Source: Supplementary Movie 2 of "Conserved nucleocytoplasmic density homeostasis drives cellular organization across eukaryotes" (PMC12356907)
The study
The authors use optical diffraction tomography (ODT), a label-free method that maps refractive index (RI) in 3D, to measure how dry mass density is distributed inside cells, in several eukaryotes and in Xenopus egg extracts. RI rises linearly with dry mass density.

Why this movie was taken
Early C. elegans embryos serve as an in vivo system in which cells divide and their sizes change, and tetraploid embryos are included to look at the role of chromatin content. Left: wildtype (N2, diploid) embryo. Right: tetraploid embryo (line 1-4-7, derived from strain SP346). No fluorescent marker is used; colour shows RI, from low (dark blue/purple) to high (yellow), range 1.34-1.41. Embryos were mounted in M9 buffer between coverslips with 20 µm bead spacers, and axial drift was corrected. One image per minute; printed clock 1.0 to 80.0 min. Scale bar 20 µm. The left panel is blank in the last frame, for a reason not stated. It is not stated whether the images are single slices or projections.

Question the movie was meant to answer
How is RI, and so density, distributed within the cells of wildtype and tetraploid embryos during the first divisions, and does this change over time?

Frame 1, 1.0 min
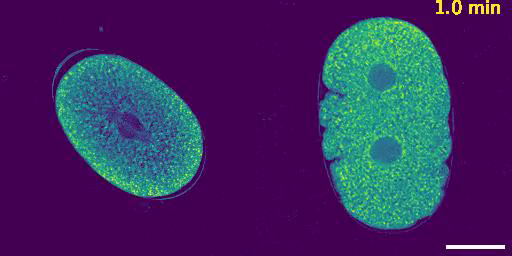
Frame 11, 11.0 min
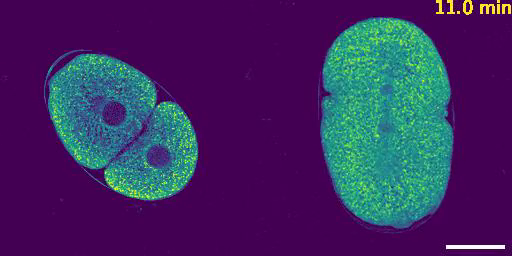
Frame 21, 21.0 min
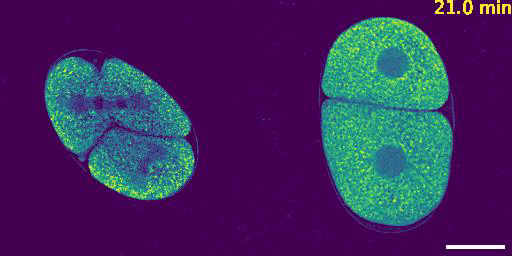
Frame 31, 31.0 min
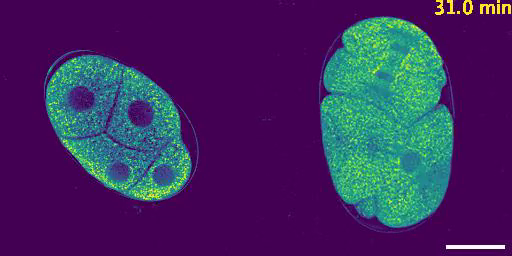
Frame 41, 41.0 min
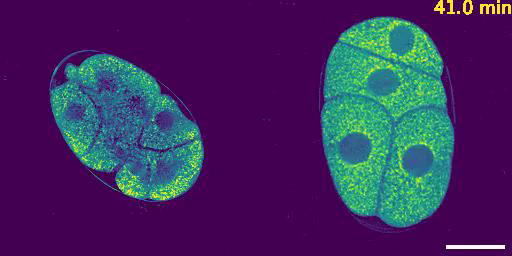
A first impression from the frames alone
Nucleoplasm reads less dense than granule-poor cytosol in the same cell. At 10-11 min and again at 21-25 min, wildtype nuclei are darker than the pale, granule-poor patch beside each of them, which is probably the centrosome region. Most strikingly, the tiny nuclei reforming at 21 min are already lower than the larger patches flanking them. The patch acts as an internal reference at nearly the same depth. If it is largely free of yolk and lipid, granule exclusion alone cannot explain the low nuclear density, and the nucleoplasm itself would be more dilute than cytosol plus microtubules. The early post-mitotic onset would then point to how the envelope reseals and imports, not only to slow swelling.

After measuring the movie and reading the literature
Worm nuclei read lighter than granule-poor cytoplasm
In two filmed early worm embryos, eight of eight nuclei measured looked more dilute than a nearby granule-poor patch; the gap closed when the nuclear envelope broke down and was back within about one to two minutes of daughter nuclei appearing, so missing yolk and fat granules is probably not the whole reason nuclei are light.

The deciding tests, labelled envelope, centrosome and ribosomes with and without import, cannot be run on this movie, and there is one embryo per genotype.

Nuclei are known to be lighter than cytoplasm. Worm cytoplasm is packed with yolk and fat granules, so perhaps nuclei are light only because they lack them. The reader noticed that nuclei are also darker than granule-poor patches beside them.

That is real. After converting colour to refractive index, the nucleus was below the patch in 8 of 8 nuclei (5 wildtype, 3 tetraploid), 26 of 26 repeated measurements, with or without minimum-seeking. The wildtype gap was mostly RI 0.004-0.011. Patches are mostly smooth, though a few are not.

Mitosis supports it. If granules were everything, the nuclear area should stay light at envelope breakdown until granules enter. It rose in 5 of 5 breakdowns while control cytoplasm did not; in tetraploid P1 it stayed smooth throughout. It then read close to the pole patch. At exit, wildtype AB daughters showed no gap at frame 19 and a gap of 15-20 at frame 20; tetraploid daughters went from none at frame 9, mixed at 10, to 27-40 at 11.

Some results do not help. The wildtype P2 nucleus reads as high as patches in other cells and has no patch of its own. A granule-poor edge cap was as low as nuclei, and tiny cytoplasmic discs can occasionally be nearly as dark. Wildtype nuclei read well below the paper's values, pointing to reconstruction bias there; the tetraploid, with flat cytoplasm and matching values, carries more weight.

What is seen is a density difference and its timing. The cause is untested. The patch is probably the centrosome zone, and worm centrosomes hold membrane and microtubules, so it is not plain cytosol; spindle material may also enter the former nucleus. Timing fits envelope formation about 100 s after anaphase and import soon after, but cannot separate import from ribosome exclusion during chromosome clustering.

The source paper reports low nuclear density in these embryos and, in frog extract, inverts the ratio by removing heavy components and restores it with ribosomes plus glycogen, largely anticipating the mechanism. Its Fig. 6 and Supplementary Fig. 7 show no granule-poor reference or mitotic time course. Human cells already show light nucleoplasm. I judge this a new case of a known kind: an internal reference and a fast return in living embryos, pending markers and more embryos.

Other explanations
1) Patch raised by dense centrosome material, not plain cytosol (about 50% that it contributes much). FOR: worm centrosomes carry a dense ER-derived reticulum, PCM and many microtubules; the nuclear area after breakdown may rise by spindle tubulin and membrane. AGAINST as sole cause: broad 4n patch (radius about 8 px) behaves alike. Not excluded.
2) Position-dependent reconstruction bias (about 10% as main cause). FOR: wildtype cytoplasm falls from about 120 to 80 or less with depth; wildtype nuclei (RI 1.342-1.349) are far below the paper's about 165 mg/mL and look darker than in Fig. 6a and Supplementary Fig. 7d. AGAINST: 4n cytoplasm is almost flat with depth, nuclei and patch equally deep (about 60 and 58 px), 4n nuclei match the paper (about 145-155 mg/mL, medium assumed 1.337), and fixed-position values change in time.
3) Residual or out-of-focus granules in the patch (about 30% contributing). FOR: some patches are rough (SD 20-31); smoothness falls in some breakdowns. AGAINST: 4n P1 at 16 min, patch SD 5.9, nucleus 6.2, gap 24.
4) Dark ringing round bright granules (about 10%): could lower tiny nuclei; large nuclei show the gap too.
5) Compression or colour-map error (<5%).

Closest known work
Nearest: PMC12356907 (source, opened). Same: low nuclear density in these embryos and a ribosome/glycogen mechanism in frog extract. Left as new: a granule-poor reference inside worm cells, and the gap closing and returning through mitosis in vivo.
PMC7732746 (opened): human nucleoplasm lighter than cytoplasm, robust over the cell cycle; suggests looking at early mitosis and embryos; no granule-poor reference in passages read.
PMC8816383 (opened): HeLa nucleoplasm lower RI; lipid-rich organelles may hide a larger gap; no embryo or mitosis.
PMC8786303 (opened, review): without Ki-67 nuclei are contaminated with ribosomes; no density.
PMC9296133 (opened): worm envelope and import timing; no density.
PMC13380966 (opened): membrane reticulum round worm centrosomes; warns the patch is not plain cytosol.
PMC6912651 (opened): ODT of mitotic chromosomes and cytosol, muntjac cells.
PMC13419497 (opened, preprint): fission-yeast nuclear size by osmotic pressure.
Not opened: PMC9410708; the Xenopus spindle density paper (Dev. Cell 2021, cited) was not found in searches.

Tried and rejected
Nearest-colour inversion of RGB: large misfits from chroma compression; luminance used. Depth correction in wildtype: the mask excluded nuclei (depth 0); the tetraploid was used. Edge cap as plain-cytosol reference: 75-90, as low as nuclei; thin-edge partial volume is a likely but untested reason, so it counts as unsupportive. P2 nucleus: no patch, poorly centred, high values. 4n daughters at 30-31 min: most gaps positive, but several discs have SD 28-34 and patch identity is doubtful, so they were not added to the count. Wildtype absolute density: disagrees with the paper, not used.

